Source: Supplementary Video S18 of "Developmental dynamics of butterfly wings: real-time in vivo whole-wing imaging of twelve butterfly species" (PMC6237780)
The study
The authors film whole wings of living pupae of nymphalid, lycaenid and pierid butterflies to document how wing tissue and colour pattern change during pupal life, and compare the species.

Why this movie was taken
Pieris rapae is the representative pierid. The animal is of wild stock from the Ryukyu Archipelago, Japan, with no genetic change. Within 30 min of pupation the right pupal forewing was lifted with forceps, exposing the ventral forewing and the dorsal hindwing, and both were covered with transparent plastic wrap. This is a single view of one pupa, in ordinary colour photographs from a digital SLR camera with close-up lenses. There is no marker or dye; colours are natural. Recording began within 1 h of pupation, with one still per minute. The file holds about 498 distinct images, each apparently repeated, so the real time between them is uncertain. No clock or scale bar is visible in the first or last frame.

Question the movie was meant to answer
How do the size, outline, movement, transparency and colour of the exposed forewing and hindwing change during pupal life, and when and where does any colour appear?

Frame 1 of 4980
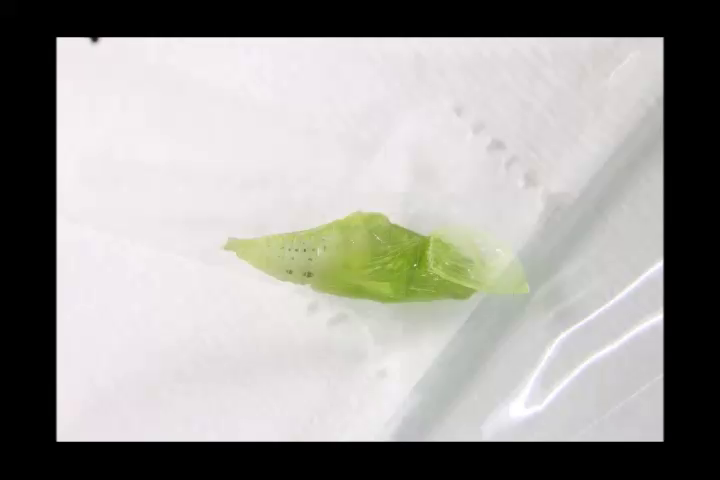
This is a newly formed *Pieris rapae* pupa whose wings are still living, unscaled sheets. Each wing is two epithelial layers, dorsal and ventral, enclosing a space where haemolymph circulates and tracheae run along the future veins. From other butterflies, it is known that the epithelium first attaches to the fresh cuticle, then withdraws, expands and reshapes. Selected cells become scale cells, and cell death trims the margin. Scales mature late; in pierids, pterins in them give white and melanin gives the dark markings. Haemolymph driven by the heart and body contractions may also move the tissue.

The right forewing has been folded forward past the head, showing its ventral face and uncovering the dorsal hindwing against the body; the spotted, tapering abdomen lies at the other end. The movie asks how these surfaces change in size, outline and clarity, and when colour appears.

At present neither wing shows adult pattern. The forewing is translucent enough to reveal the background through its distal part, and fine pale lines fanning from its base and across the hindwing are probably tracheae. The body's green probably comes from bile pigment and carotenoids in haemolymph and underlying tissue, so it is not wing pattern. A still cannot reveal contractions.

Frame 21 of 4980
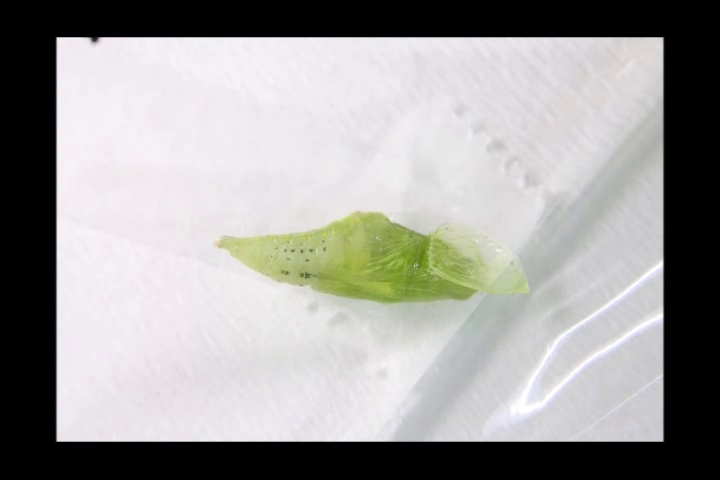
The abdomen extends slightly while both exposed wings hold their size and outline. Its tip moves away from the wings and the cuticular spots shift with it, most for those nearer the tip, whereas the hindwing and the forewing's folded base stay in place. This gradation suggests that the soft abdominal segments are sliding apart, rather than the whole pupa moving. Intersegmental muscle relaxation or haemolymph pressure could do this while the new cuticle is still pliable; settling after handling is also possible. The extension comes mostly early and then slows, and nothing here shows a rhythm.

The forewing margin and the probable tracheae look crisper, and the distal forewing looks clearer, but the first image was heavily compressed, so I would not read this as tissue clearing. The same caution applies to the darker spots, although melanin is probably still being deposited in the pupal cuticle. Neither wing shows scale colour, as expected so soon after pupation.

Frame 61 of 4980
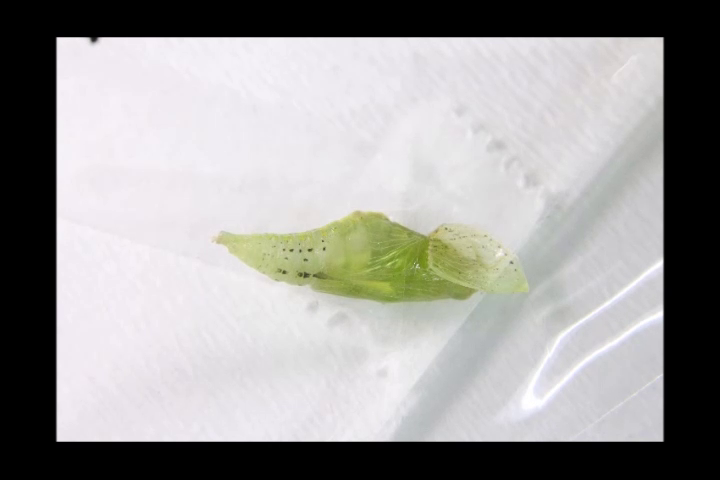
The pupa is melanising its fresh cuticle while its abdomen actively bends. Dark specks appear along the forewing's outer margin and in rows across it, and gradually become more numerous and distinct as the abdominal spots also darken and enlarge. In other insects, epidermal cells supply catecholamine precursors that oxidases convert to melanin in new cuticle. The specks probably lie in the forewing's outer, dorsal cuticle and show through the translucent tissue. The hindwing, normally covered, gains no comparable specks. Scale pigment is unlikely so early. The browning along the forewing's folded base could be tanning or a response to handling.

The abdomen swings repeatedly toward and away from the wing side, while the thorax and both wings stay in place. Intersegmental muscles probably drive this, so settling now poorly explains the earlier extension. Sampling is too sparse to establish a rhythm, and neither wing clearly changes size or outline.

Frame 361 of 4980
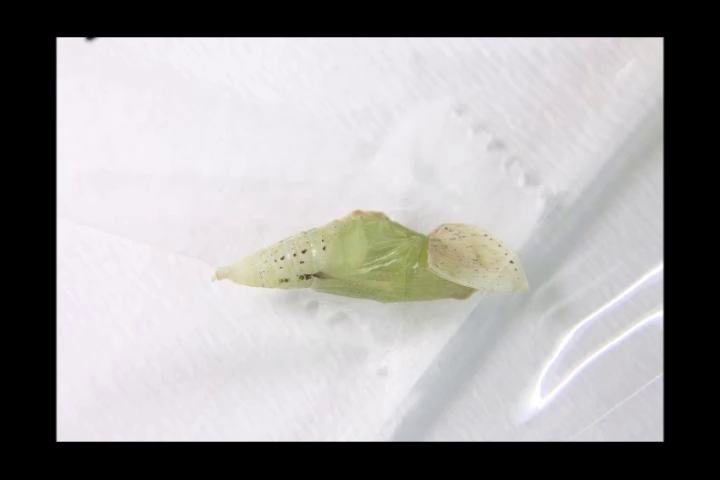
The exposed forewing loses its green and turns pale tan and more opaque, fastest early on, while its size and outline hold. The tan tone spreads from the base across most of the wing, leaving the tip palest. Cuticle tanning probably contributes, since quinones cross-link and brown new cuticle in other insects. The ridge on the thorax also browns away from the fold, so handling alone cannot explain the colour. Green haemolymph draining from the folded wing, or tissue thickening or deteriorating, could add to the change. It is not adult scale pattern.

The abdomen also pales gradually and the body and hindwing become duller, probably because hardening cuticle and changing tissue beneath, perhaps fat body, mask the green haemolymph. The hindwing's probable tracheae remain visible but lose contrast, and it gains no pattern.

The abdomen keeps swinging toward and away from the wing side many times, changing posture between most sampled images, with the thorax and wings anchored. Its intersegmental muscles are therefore very active, and the joints remain flexible as the cuticle around them tans.

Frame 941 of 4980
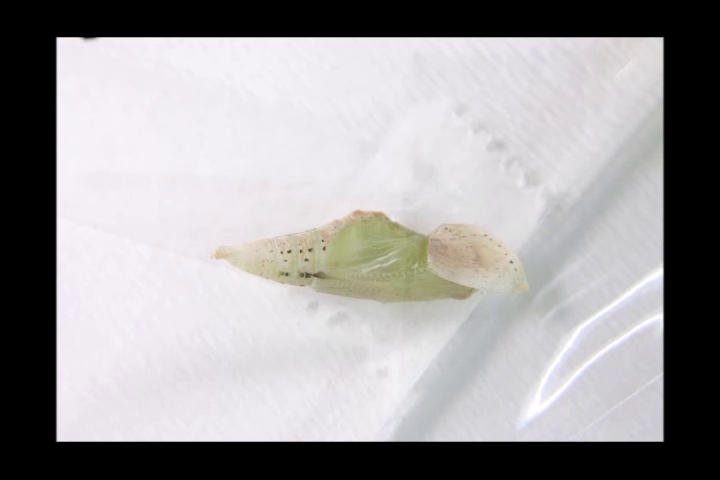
The pupal cuticle is setting its camouflage colour, and it does so regionally. A pinkish-buff tone strengthens along the back of the abdomen, mostly in the first half of the interval, and the exposed ventral surface beside the hindwing shifts from green toward grey-tan. The forewing becomes pinker brown and then pales slightly, while its tip stays pale. Quinone tanning with cuticular pigment probably drives this; in *Pieris*, pupal colour is known to be adjusted to surroundings by light-dependent hormonal control.

The hindwing stays green and translucent, with bright probable tracheae. Its normally covered cuticle is probably thinner and less pigmented, so the green tissue beneath still shows. This favours cuticular masking over a general loss of green haemolymph, and weakens my earlier suggestion that the hindwing itself was clouding. Late in the interval its tracheal fan begins to shift slightly from one image to the next while the thorax and forewing stay fixed, so the hindwing tissue itself is probably starting to move.

The abdomen swings dorsally and back repeatedly, then becomes much quieter in the last part of the interval. Both wings keep their outline, and neither shows scale colour.

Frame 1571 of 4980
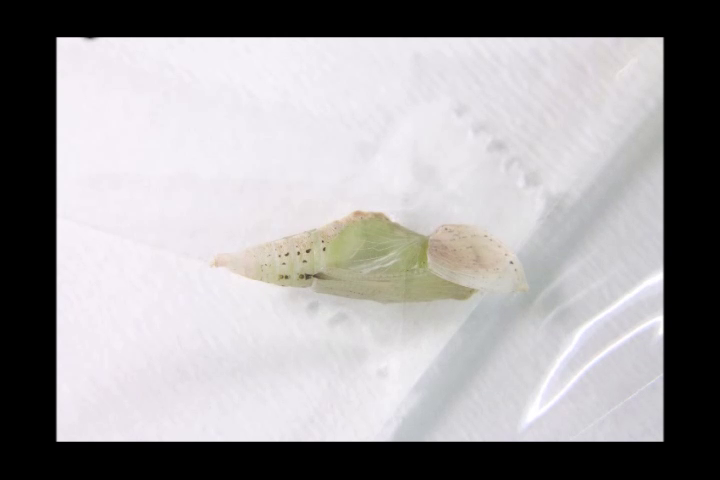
The hindwing tissue is now pulsing while both wings remain in the quiet phase before scale colour. Its tracheal fan jumps slightly and returns between successive images, in bouts, by less than a hundredth of the hindwing's length, while the thorax and forewing stay fixed. The jumps occur even when the abdomen is still, so body bending does not explain them. In other butterflies, pupal wings make slow contractions, about one to five per hour in *Zizeeria maha* (PMC8320941); haemolymph pressure or epithelial tension could drive them. The images are too far apart to show a rhythm.

More fine pale tracheal branches fan out from the hindwing base over green tissue that has kept its outline. Fuller air-filling, branch growth or a clearer overlying cuticle could explain this, and the frames cannot separate them.

The tapering end of the abdomen gradually turns pinkish white, probably as maturing cuticle or fat body masks the haemolymph. The forewing's brown softens slightly and its tip loses its remaining green tint, perhaps from reduced haemolymph beyond the fold.

The abdomen flicks ventrally and back several times through the interval, less often than before, so its intersegmental joints still work despite tanning.

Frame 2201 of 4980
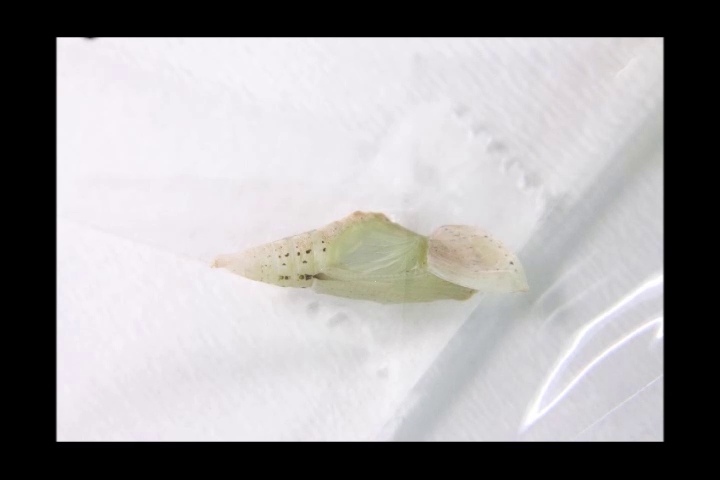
The hindwing is now turning cloudy from within. A milky grey-green tone replaces clear green in its central blade and gradually extends toward the distal margin, until it fills a broad oval edged by a greener rim. The probable tracheae lose contrast, so tissue above or around them is probably scattering more light. Thickening epithelium, growing scale cells or secreted cuticle could do this; separation from the pupal cuticle is another possibility. It is not yet adult pattern, and the white scale pterins of pierids usually come much later.

The rim may be peripheral tissue outside the future adult margin, which in other Lepidoptera dies back, but cell death is not visible here. The thorax and ventral surface stay green, which argues against a general loss of haemolymph colour.

The hindwing's tracheal fan still jumps slightly between images, independently of the abdomen, so the tissue keeps pulsing as it clouds. The forewing holds its outline, shows no comparable jumps and pales slightly without comparable zoning. The abdomen flicks dorsally and back several times, then holds still near the end of the interval.

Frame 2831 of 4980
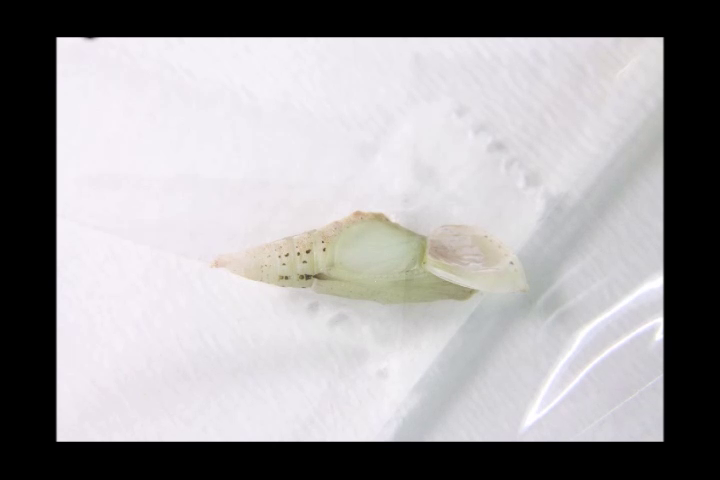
The hindwing blade becomes a nearly uniform milky sheet, with the opacity spreading from its centre and distal part back toward the base. The probable tracheae fade in the same order, with the basal fan the last to go, so they are probably being veiled rather than lost. Growing scale cells and their cuticle would scatter light like this before pterins make the wing truly white. The fan's small jumps continue early on and then cease as the blade turns milky; in *Junonia orithya* the contraction pulses likewise end as the wing becomes grey-white (PMC3931798). The clear green rim persists and its inner border sharpens, which fits a future adult margin with peripheral tissue outside it, though no cell death can be seen.

The forewing changes late and faster. Its tan area becomes streaked and sharply bounded, perhaps as the wing separates from its pupal cuticle, and the dark specks of the opposite, dorsal cuticle grow fainter as if veiled by thickening tissue. A yellow-green tint appears at the base of the leading edge, at the ventral border, and may be the first scale pigment or haemolymph in that edge.

The abdomen still bends slightly dorsally now and then and returns.

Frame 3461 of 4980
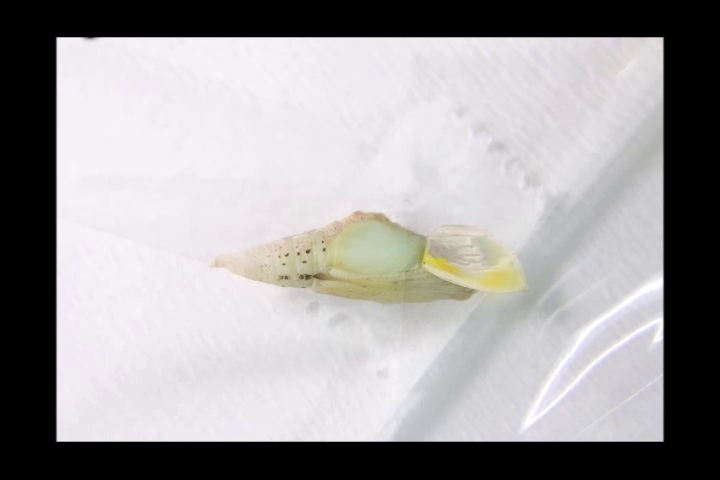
The forewing is probably laying down its yellow scale pigment, first along the base of its leading edge, then as a separate patch near the tip; both deepen steadily toward orange, and the outer margin begins to follow late. In the same study's film of a *P. rapae* forewing left in place, the basal leading edge and outer margin also yellow well before melanin, so lifting or damage need not explain it. The adult underside has a yellowish forewing tip and pierid yellow is usually pterin, though nothing here identifies the pigment, and carotenoid-bearing haemolymph could contribute near the fold. The streaked tan area fades toward grey-white and the opposite cuticle's specks almost disappear, probably as scale-bearing tissue thickens in front of them.

The hindwing blade becomes smoother and a purer green, turning slightly yellower late, while its rim turns clearly yellow. Pigment on the hindwing's underside, yellow in the adult, or green haemolymph behind the scattering layer could colour it. White scale colour is not yet evident.

The ventral surface turns from green to olive-tan late, probably as the appendages folded there begin to colour. The abdomen makes only a few small bends.

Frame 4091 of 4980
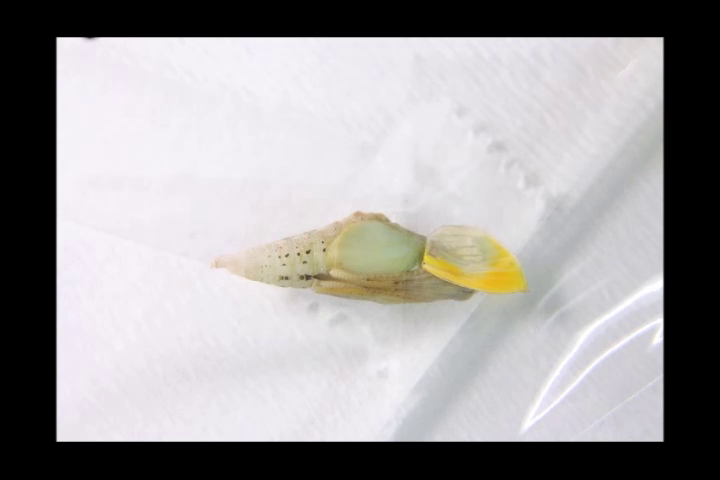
The forewing's yellow pattern completes itself. The patch near the tip joins the basal band along the leading edge, then yellow extends up the outer margin, and the tip deepens to orange; all three regions level off together near the end of the interval. A gradual rise to a stable plateau fits pigment accumulating in scales until synthesis stops better than fluid drifting through the wing, although the hue is stronger than the adult's pale yellow underside. Wet, translucent scales probably let more of the pigment show. The grey, streaked centre changes little, as expected where the adult wing is white.

The hindwing blade turns a yellower and slightly darker green, then begins to lose some of that yellow late, and its rim stands out less. Yellow scales on its underside showing through, or changing haemolymph behind it, could do this. No white appears.

The ventral surface keeps browning, and lengthwise dark lines emerge, probably outlining folded appendages whose adult cuticle is maturing.

The abdomen bends dorsally and returns several times, mostly in the second half of the interval, so its muscles still work and the pupa is alive.

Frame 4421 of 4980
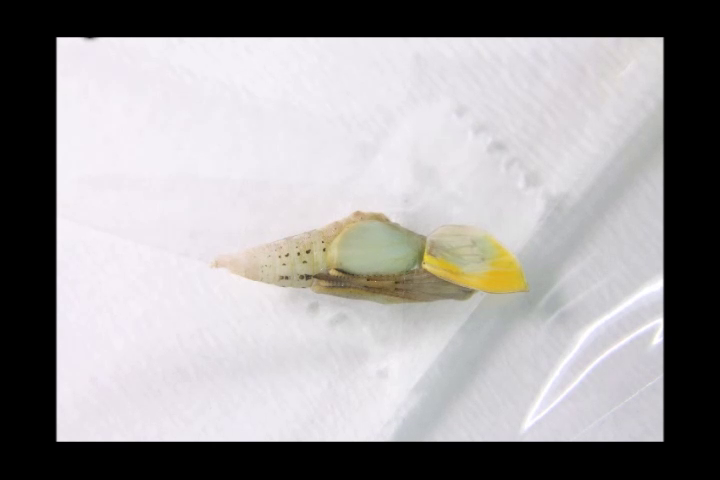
The pupa is pigmenting adult cuticle beneath its shell. The ventral surface keeps browning, and late in the interval its lengthwise lines darken sharply, with fine, regular cross-bands appearing on a slender structure just below the hindwing. Adult *Pieris* antennae are banded, so this is probably a maturing antenna, though another segmented appendage is possible. Such ordered pigment fits regulated melanin deposition. The abdomen still bends slightly a few times, as expected of a living pupa.

The hindwing blade loses some yellow and becomes a cooler, grey-green tone without brightening, and pale streaks show across it, perhaps veins or folds. Adult white is not yet clear.

The forewing's yellow zone has stopped advancing and holds its extent, including along the outer margin; only its tip softens very slightly from orange. That stability fits pigment fixed in scales better than shifting fluid. Its centre remains grey and streaked, without clear adult pattern, so the white scales there are probably still wet and translucent.

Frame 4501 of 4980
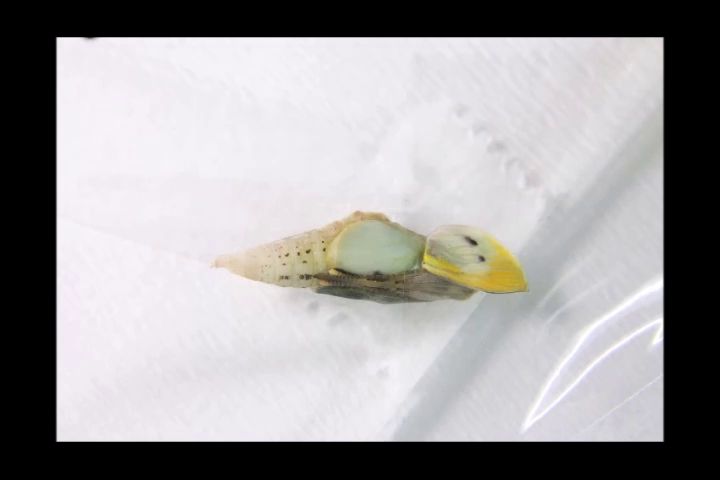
The forewing is now laying down adult pattern: two black spots emerge at fixed positions in its pale central blade. Faint smudges at first, they darken steadily, the one farther from the ventral edge leading, without spreading much. Scale cells there are probably making melanin, usually a late step in pupal wings. In *P. rapae* the transcription factor Spalt marks these future spots soon after pupation (PMC3610209), so a prepattern set early is probably being filled in now. The spots match the pair on the adult underside, though the dorsal pair could show through.

The centre of the forewing is therefore living, patterned tissue despite the fold at its base. The yellow of the leading edge and tip dulls somewhat as melanin appears; dark scales on the dorsal face behind it could do this without any loss of yellow.

A dark spot also strengthens at the hindwing's ventral, leading edge, where the adult has its costal spot, while the blade loses a little more of its yellow. The ventral surface blackens from its abdominal end, perhaps the dark tip of the opposite forewing beneath the cuticle. The abdomen stays still.

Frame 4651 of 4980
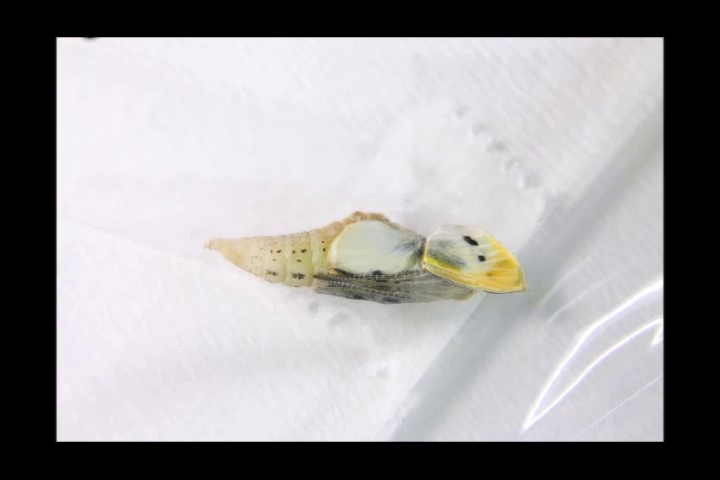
The pharate adult completes more of its melanin pattern, then probably prepares to emerge. Dark dusting spreads out from the hindwing base, faint at first and then strong, matching the black basal scales of adult *P. rapae*; the forewing base greys similarly, and its two spots enlarge and gain firm edges without moving. Scale cells at these sites are probably depositing melanin on a fixed prepattern.

The last step is abrupt and starts in the hindwing: pale veins stand out, then the blade brightens from grey-green toward a milky, still faintly green white. The forewing follows, its yellow breaking into pale streaks, and the antenna-like bands sharpen. This is too fast for pigment synthesis alone. In other insects, moulting fluid is resorbed before eclosion and air enters beneath the old cuticle; dry scales then scatter far more light, revealing white pterins probably made earlier. The same change would make yellow scales look paler without removing pigment.

Shortly before this the abdomen bends dorsally, and it then lengthens, opening yellow-green bands between segments. The pupa's muscles are probably already preparing for emergence.

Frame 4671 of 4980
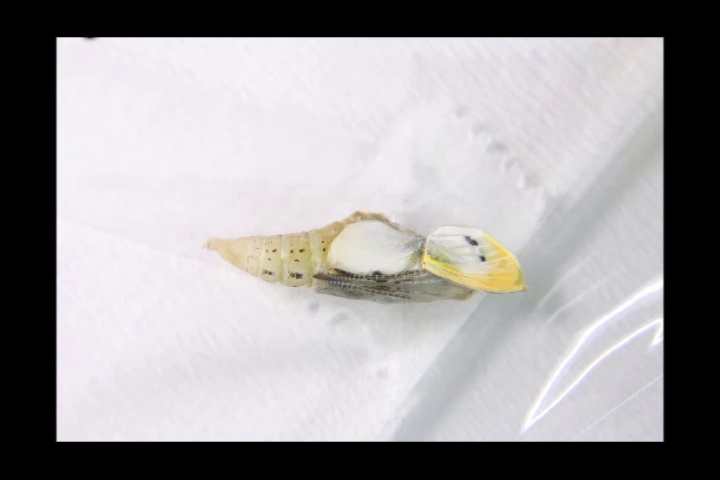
The pupa is probably finishing the drying that precedes emergence, as air replaces moulting fluid around the scales. The hindwing loses its last green tint and becomes clean white, while the forewing's central blade also whitens between newly distinct, vein-like streaks. Dry scales scatter more light, so pterin white probably brightens without new synthesis.

The dark markings support this. The dusting at both wing bases fades, the forewing spots become paler and broken by streaks, and the blackened ventral surface turns greyer. Melanin is a stable polymer, so it is probably being veiled rather than lost. Some of the forewing's dark pattern may lie on its dorsal face and have shown through wet, translucent tissue.

The forewing's tip stays strongly yellow, favouring pterin fixed in scales there, whereas a greenish streak near its base may be remaining fluid. The abdomen extends slightly and its intersegmental bands widen, probably through muscle activity or haemolymph pressure. The pupal shell has not visibly split.

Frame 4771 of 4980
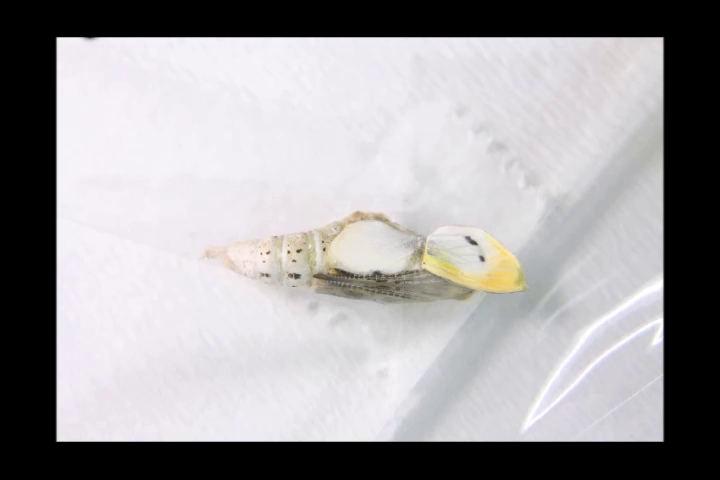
The drying that precedes emergence now reaches the abdomen, where air probably replaces moulting fluid between the adult and its pupal shell. The abdomen loses its yellow-green quickly early on, as white bands appear at the intersegmental joints, and then slowly becomes pinkish white; the last green lingers beside the hindwing. Adult scales and an air-backed cuticle would scatter light and veil the green body beneath, and haemolymph shifting forward could add to it. The cuticular spots persist against this paler background, so they mark the old shell rather than the adult.

The forewing follows the same course: its tip changes from streaked, glossy-looking yellow to a paler, more even, matte yellow, with greenish traces at the apex and basal ventral edge that are probably residual fluid. This supports pterin-bearing scales there. Its two spots stay fixed, while the hindwing remains white.

The abdominal tip shifts slightly toward the ventral side. Neither wing expands and the shell shows no split, so emergence has not visibly begun.

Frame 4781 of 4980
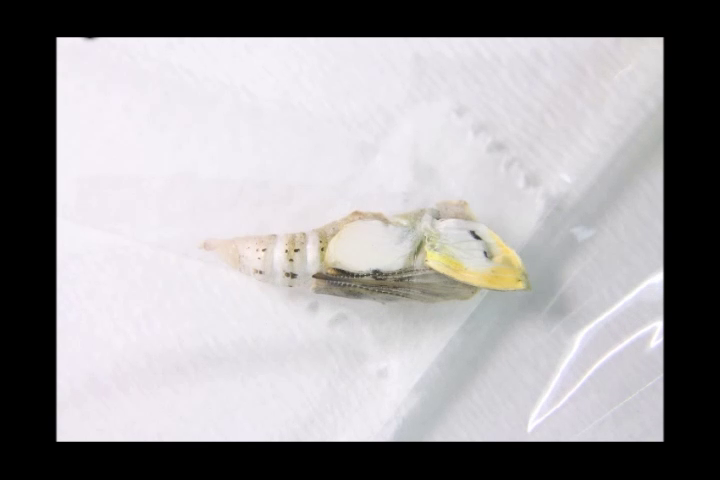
Emergence has probably begun: the pupal shell opens abruptly, early in the interval, on the dorsal side near the folded forewing's base. A stiff, tan piece of cuticle stands away from the body there, and whitish to greenish material, probably adult thorax and wing base, appears between it and the hindwing. In other insects, abdominal contraction and air swallowing drive haemolymph forward, swelling the thorax until weak lines in the old cuticle split.

The abdomen fits such effort. It lengthens slightly, its tip lifts dorsally, and the white bands widen as the spotted shell rings slide apart, probably exposing stretched intersegmental membrane backed by pale adult scales.

The forewing's base crumples and its two spots narrow and lie closer to the outer margin, while its tip barely moves. The wing is probably being tilted, or drawn within its sheath, as the thorax shifts; the spots themselves have not been remodelled. Neither wing expands, and the hindwing remains in place.

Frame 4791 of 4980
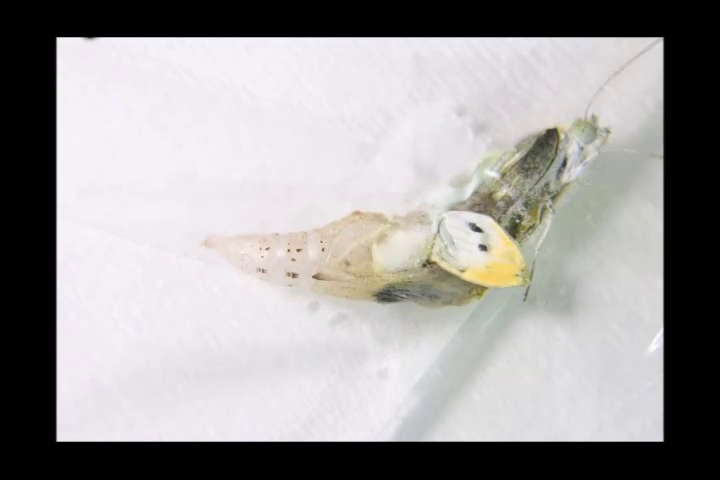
The adult breaks abruptly, but only partly, out of its shell: head, antennae, legs and dark body parts now lie outside the dorsal side, beyond the folded forewing, while its rear end is out of sight. Muscle effort and haemolymph pressure probably drive this exit, with the legs helping to pull.

The exit releases fluid. A greenish, lobed pool spreads under the wrap around the legs and beyond the forewing. It may be residual moulting fluid, or haemolymph from tissue torn as the folded, pinned wing was pulled.

The emptied abdominal shell is now translucent and its white bands are much fainter, so the adult's pale body supplied most of their brightness; the spots remain on the shell. The banded structures have left the ventral surface and antennae are free. The dark ventral patch moves forward, as expected if the opposite forewing's tip is being drawn from its case.

The hindwing's distal edge also retreats toward its base, leaving clear cuticle behind, so it is being withdrawn rather than shrinking. The lifted forewing stays put and unexpanded, crumpled at its base, perhaps held by its old cuticle or the wrap. Its spots regain their shape and spacing, supporting earlier tilting.

